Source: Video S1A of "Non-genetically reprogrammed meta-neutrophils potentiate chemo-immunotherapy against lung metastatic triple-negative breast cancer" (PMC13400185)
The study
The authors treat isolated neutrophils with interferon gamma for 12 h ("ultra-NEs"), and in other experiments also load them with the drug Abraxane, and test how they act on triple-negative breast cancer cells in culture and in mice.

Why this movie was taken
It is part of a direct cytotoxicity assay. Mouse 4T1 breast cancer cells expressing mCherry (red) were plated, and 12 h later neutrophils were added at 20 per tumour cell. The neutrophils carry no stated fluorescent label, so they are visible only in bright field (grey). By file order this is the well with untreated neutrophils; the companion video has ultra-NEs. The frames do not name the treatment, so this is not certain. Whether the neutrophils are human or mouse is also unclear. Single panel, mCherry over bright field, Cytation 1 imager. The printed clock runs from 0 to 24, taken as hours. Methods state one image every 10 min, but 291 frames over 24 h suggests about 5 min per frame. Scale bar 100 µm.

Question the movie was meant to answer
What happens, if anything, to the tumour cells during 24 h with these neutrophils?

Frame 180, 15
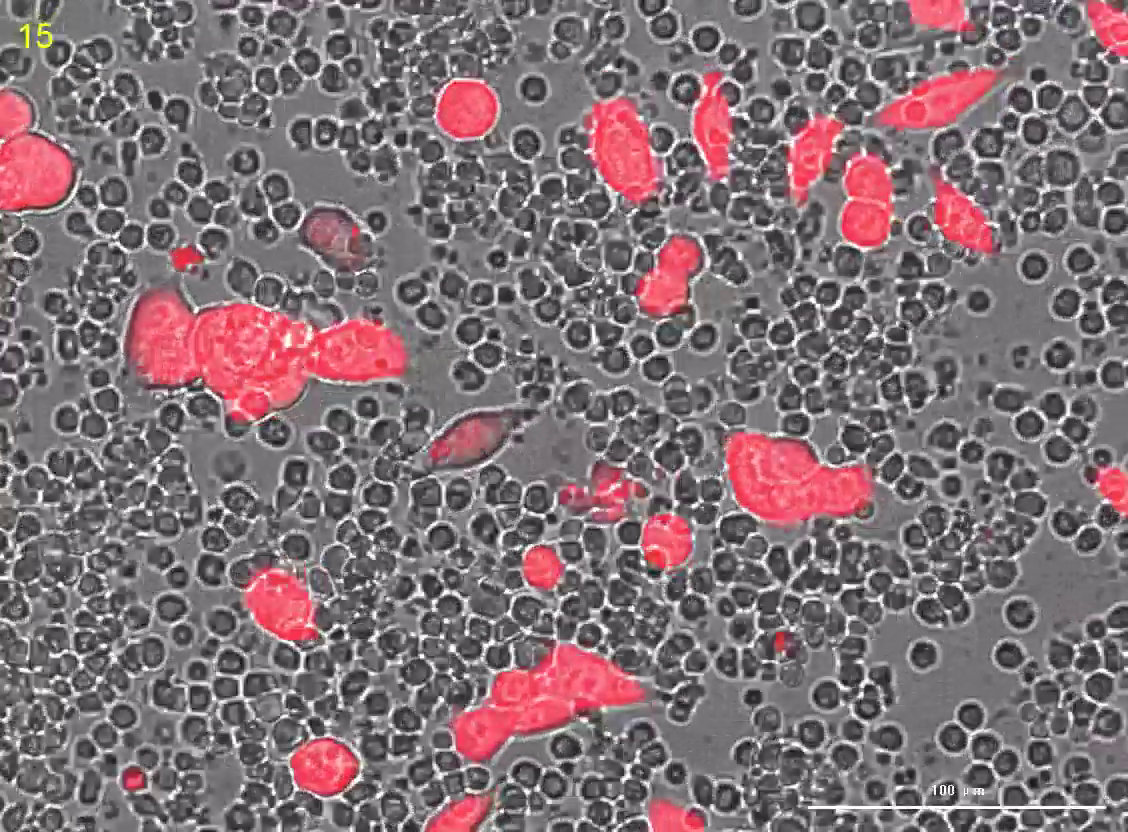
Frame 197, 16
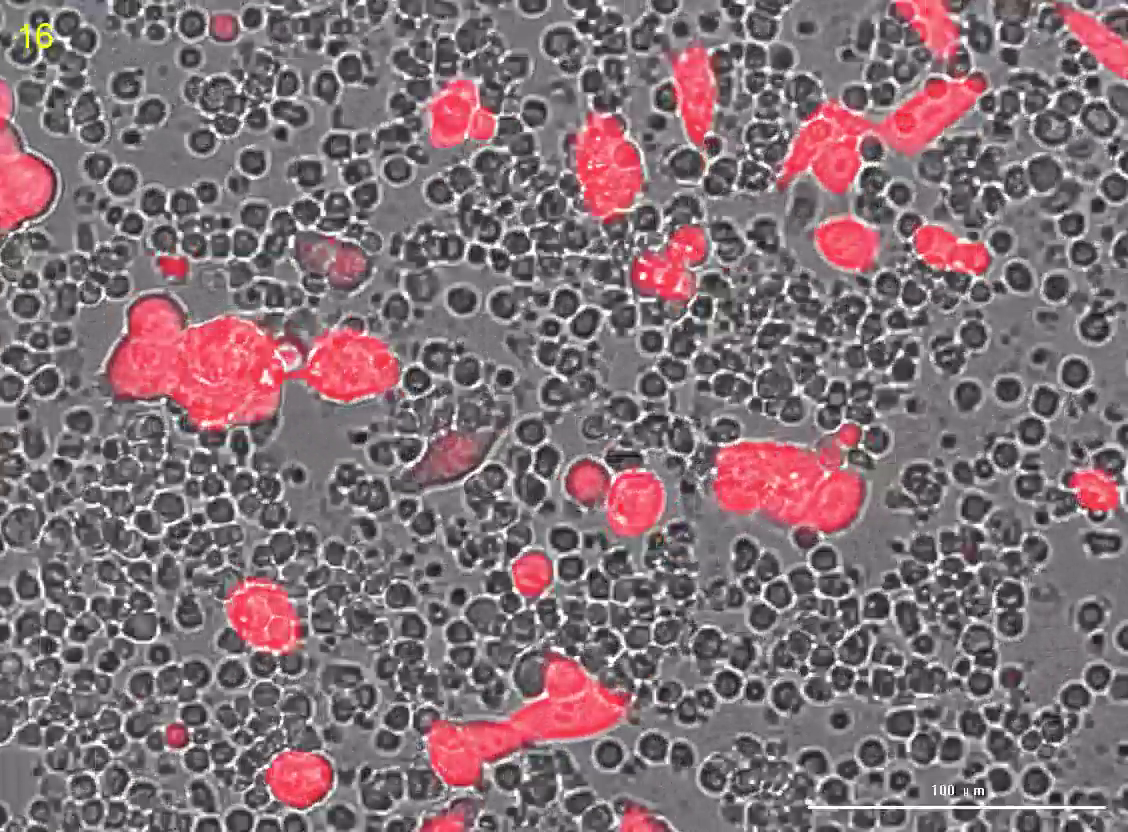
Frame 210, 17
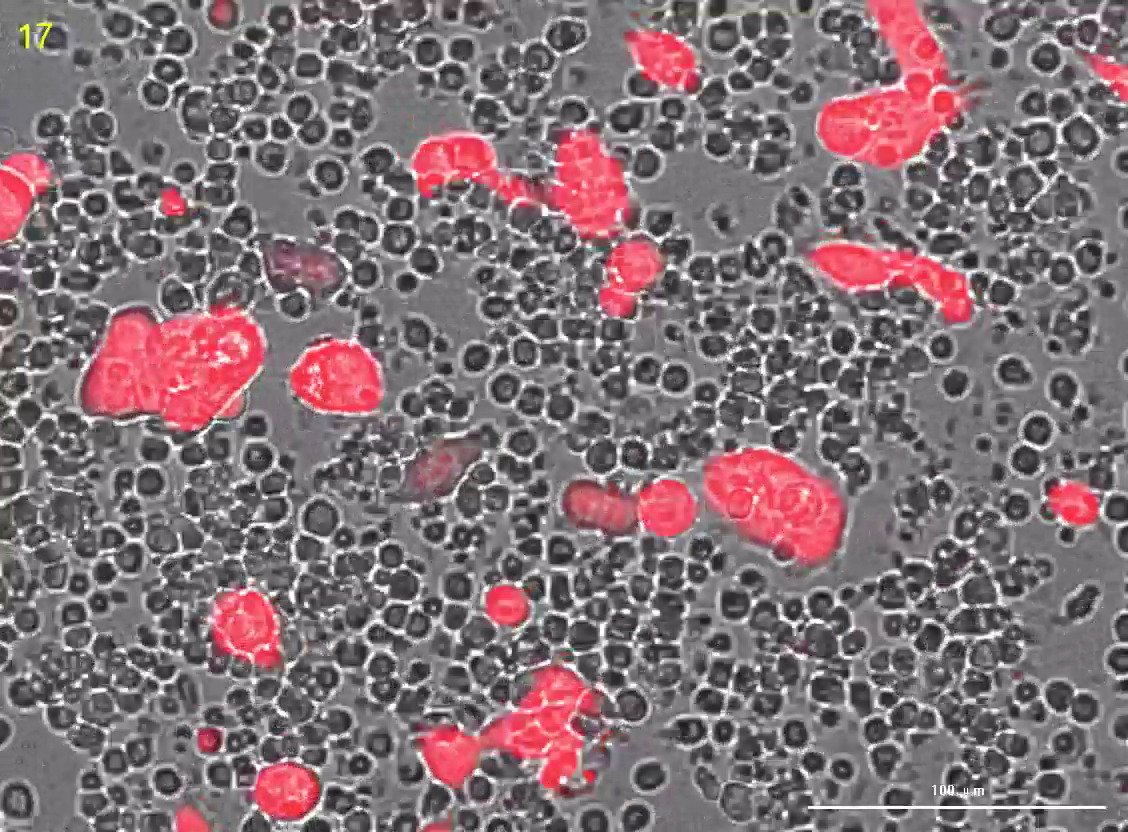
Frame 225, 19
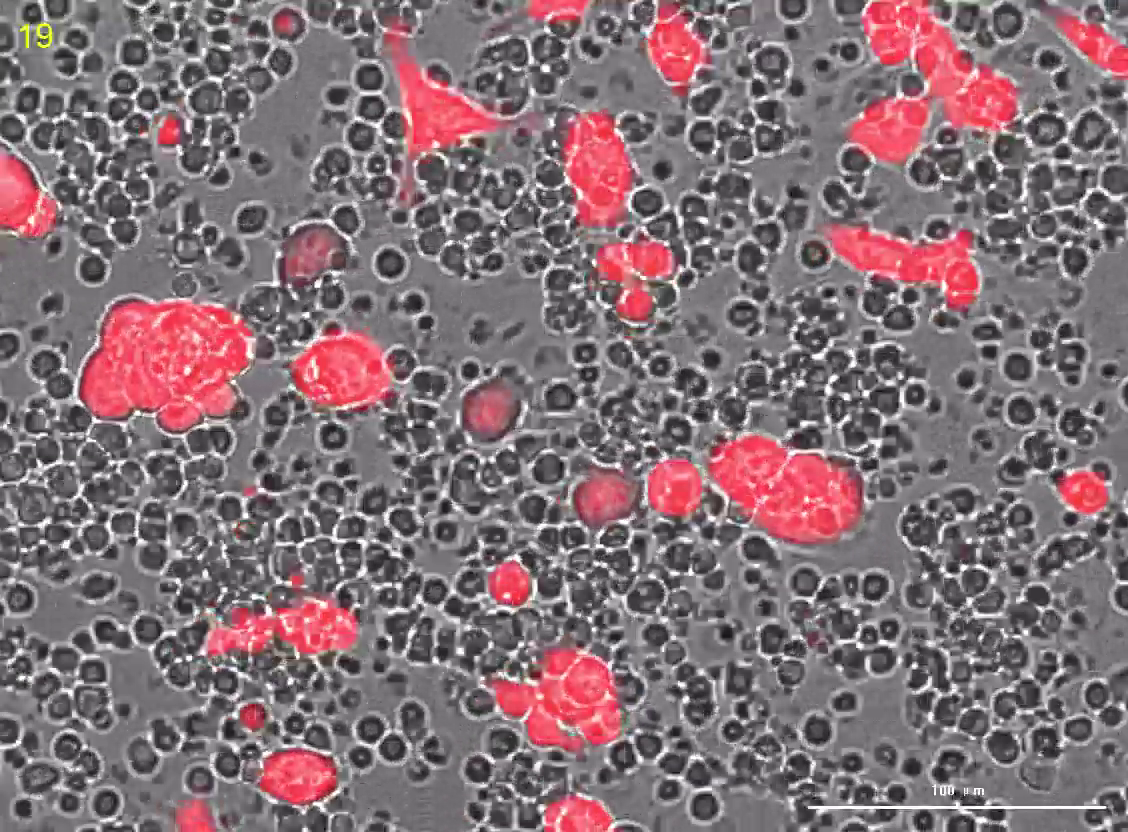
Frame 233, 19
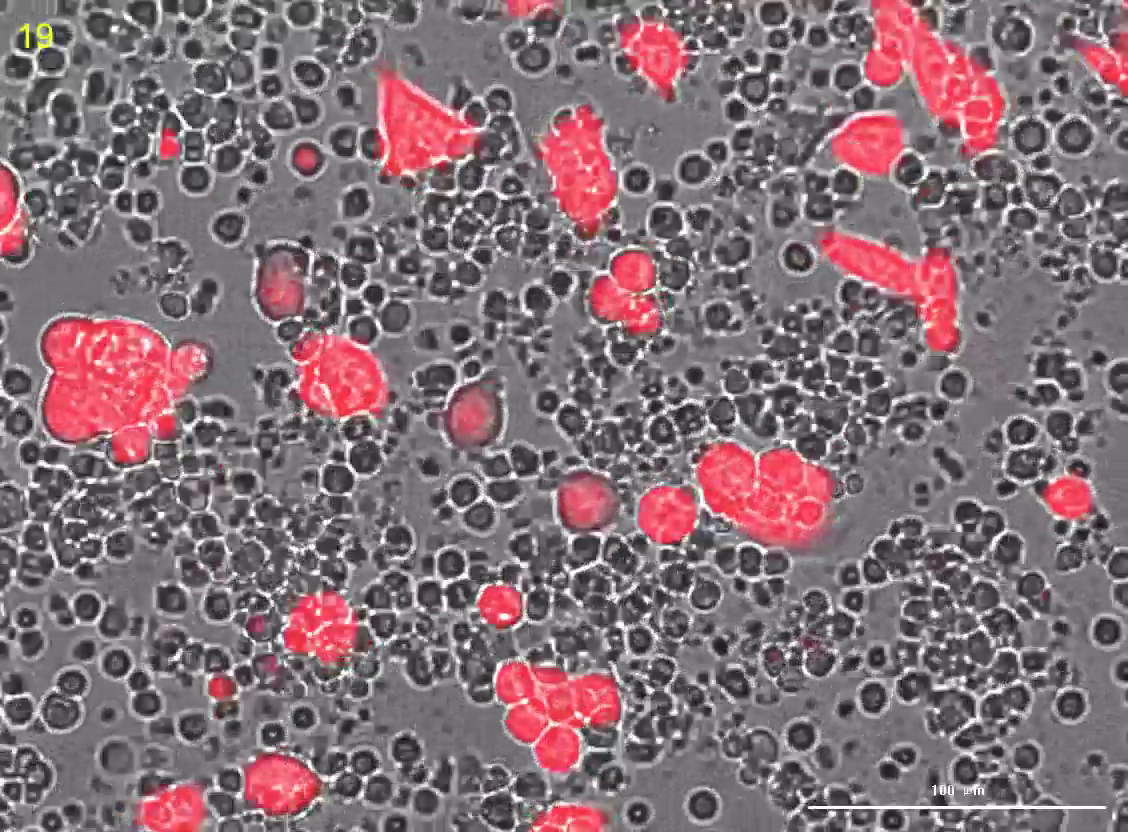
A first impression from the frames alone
A bright tumour cell seems to lose part of its mCherry at cytokinesis, stays dim for hours, then brightens: possible rupture with repair. Seen: the mother is a uniformly bright ball (frame 175). After cleavage it becomes a ragged, dim strand (frames 180-183), and the two rounded bodies are still dimmer than nearby bright cells (191-197). Their joined product stays dark-cored and dim (208-241), then brightens from about frame 257 to 282. My notes explained the dimness by thinness, but that does not fit well once the bodies are round again. Known: cytosolic fluorescent protein escapes through membrane breaks, and cells can reseal and resynthesise it. Inference: a transient leak at an abnormal division, followed by repair and survival, which an endpoint lysis assay would miss. Saturated display, focus height and the neighbouring knobbly cell make identity and intensity uncertain.

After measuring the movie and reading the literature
Dim daughter cells after division: leak not shown
One bright tumour cell divides, its daughters spread thin, round up dim, come together into one dim body and brighten over hours, but the red display is clipped and changes with cell shape, so this movie cannot show whether any red protein leaked out.

The test that would decide this, the mother's total mCherry against that of both daughters, cannot be run on this movie because the mother is clipped. What follows concerns one cell in one movie.

The sequence the first reader described is there. A bright tumour cell rounds up, cleaves at frame 177, and one frame later is a long, dim, ragged strand. By 187 the daughters are two small round bodies on a dim bridge. From 202 to 215 they come together into one outline, which stays dim and brightens until about frames 271-280. Its neighbours show no visible change at 178.

Every bright cell sits at one red ceiling, and the mother is flat at that ceiling over most of her width. Her content is known only as a minimum, 525-566k with the radius fixed; free fits reach 1,215k. The joined body reads 332-386k at 220-230 and 635k at 277. Taken at face value that is a dip of about 30-40% and a full return.

Displayed red is not a faithful measure of content. In the one unclipped rounding event measured, a dim neighbour that does not divide goes from 151k to 325k in two frames. The cause of that jump, black level, height or focus, was not separated, but it exceeds the target's dip. Roundness alone does not rule out thinness either: daughters are smaller balls, and the mother's minimum peak scaled to their radius predicts 242-275, against 243-265 fitted in one daughter. At 220-235 the joined body looks flatter than the mother; at 277 its peak matches her minimum.

Several measurements go the other way. Two equal daughters would total about 400-430k, below the mother's minimum. The late rise is smooth (rho 0.97), a neighbour does not share it before about frame 265, and it does not follow shrinking area. Ordinary protein growth exaggerated by a display threshold may explain it, but the threshold was not measured. A true leak stays possible, at about 0.15.

What is seen is a division whose daughters appear to rejoin. Failed cytokinesis is an inference and a known kind of event. Any role of neutrophils is untested. The paper's text, Figure 1 and supplementary legends do not mention this. The nearest opened paper, PMC8410835, shows reversible sublethal damage by T cells with leak reporters. Of two other movies opened, one was usable, and its sampled sheets showed no match. Raw unsaturated images, a second cytosolic marker and an impermeant dye would settle it.

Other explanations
1. Leak at division, repair and resynthesis (first reader): about 0.15. For: abrupt onset and points (a)-(d) above. Against: G1 changes more with shape alone (n = 1); the fitted rise of about 65% over frames 230-277 (~3.9 h) is faster than expected for a constitutive marker that doubles once per cycle (inference). No dye, no second marker.
2. Ordinary mCherry growth exaggerated by a display threshold, with slow rounding: likely a contributor to the late rise, not exclusive of the main account. For: monotone rise; bright-field rim radius from 35 to about 32-33 px. The threshold was not measured.
3. Focus: contributor only. G1 also rises after about 265 (277k to 345-389k), as the focus visibly shifts; but the fall at 178 is local and the rise starts earlier.
4. Wrong cell tracked: below 0.05. The always-dim G1 and G2 are separate bodies in the frames viewed.
5. Loss of cytoplasm as fragments or to neutrophils: about 0.1. Frames 178-182 look fragmented, then appear to draw together by 183-185; small losses cannot be excluded.
6. The daughters merely overlap or adhere and never rejoined: about 0.25 for that part. A single outline holds from 207 on in the frames viewed.

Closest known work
Nearest opened: PMC8410835 (passages). T-cell attack causes reversible pores and nuclear rupture in tumour cells, with recovery (NLS-GFP leak, median 49 min). Same: sublethal damage and recovery. Different: T cells, dedicated leak and calcium reporters, not tied to division. It divides GFP by H2B-mCherry because focus drift alters intensity, a control missing here. What would be new is loss and refilling of cytosolic mCherry at cleavage, and that is not shown.
PMC4910772 (opened; the passages returned covered only cell culture): from its abstract, live imaging of binucleation in MDA-435 cells under carbon nanotubes. Similar only in possible failed division.
Search results only, not opened: PMC9288431 (ESCRT repair in escape from cell death); PMC5412395 (cytokinesis failure under v-Src).
Five searches found no report of transient mCherry loss at cytokinesis; this is a small search.

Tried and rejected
Mother versus daughters total: attempted, not decidable because of clipping. First masks failed where the mother touched the knobbly cell; fixed circles replaced them, and frames 177, 184 and 188 stay contaminated. Component tracking fails before frame 229. Free sphere fits to the mother are degenerate. The idea that brightening follows compaction frame by frame came out against (rho -0.16, p 0.35, detrended positive). Other rounding or dividing cells at 166-226 mostly stay bright, but they are clipped and cannot test conservation. No extracellular plume was measured. Not run: a black-level estimate, and repeats of the G1 control in further unclipped cells.

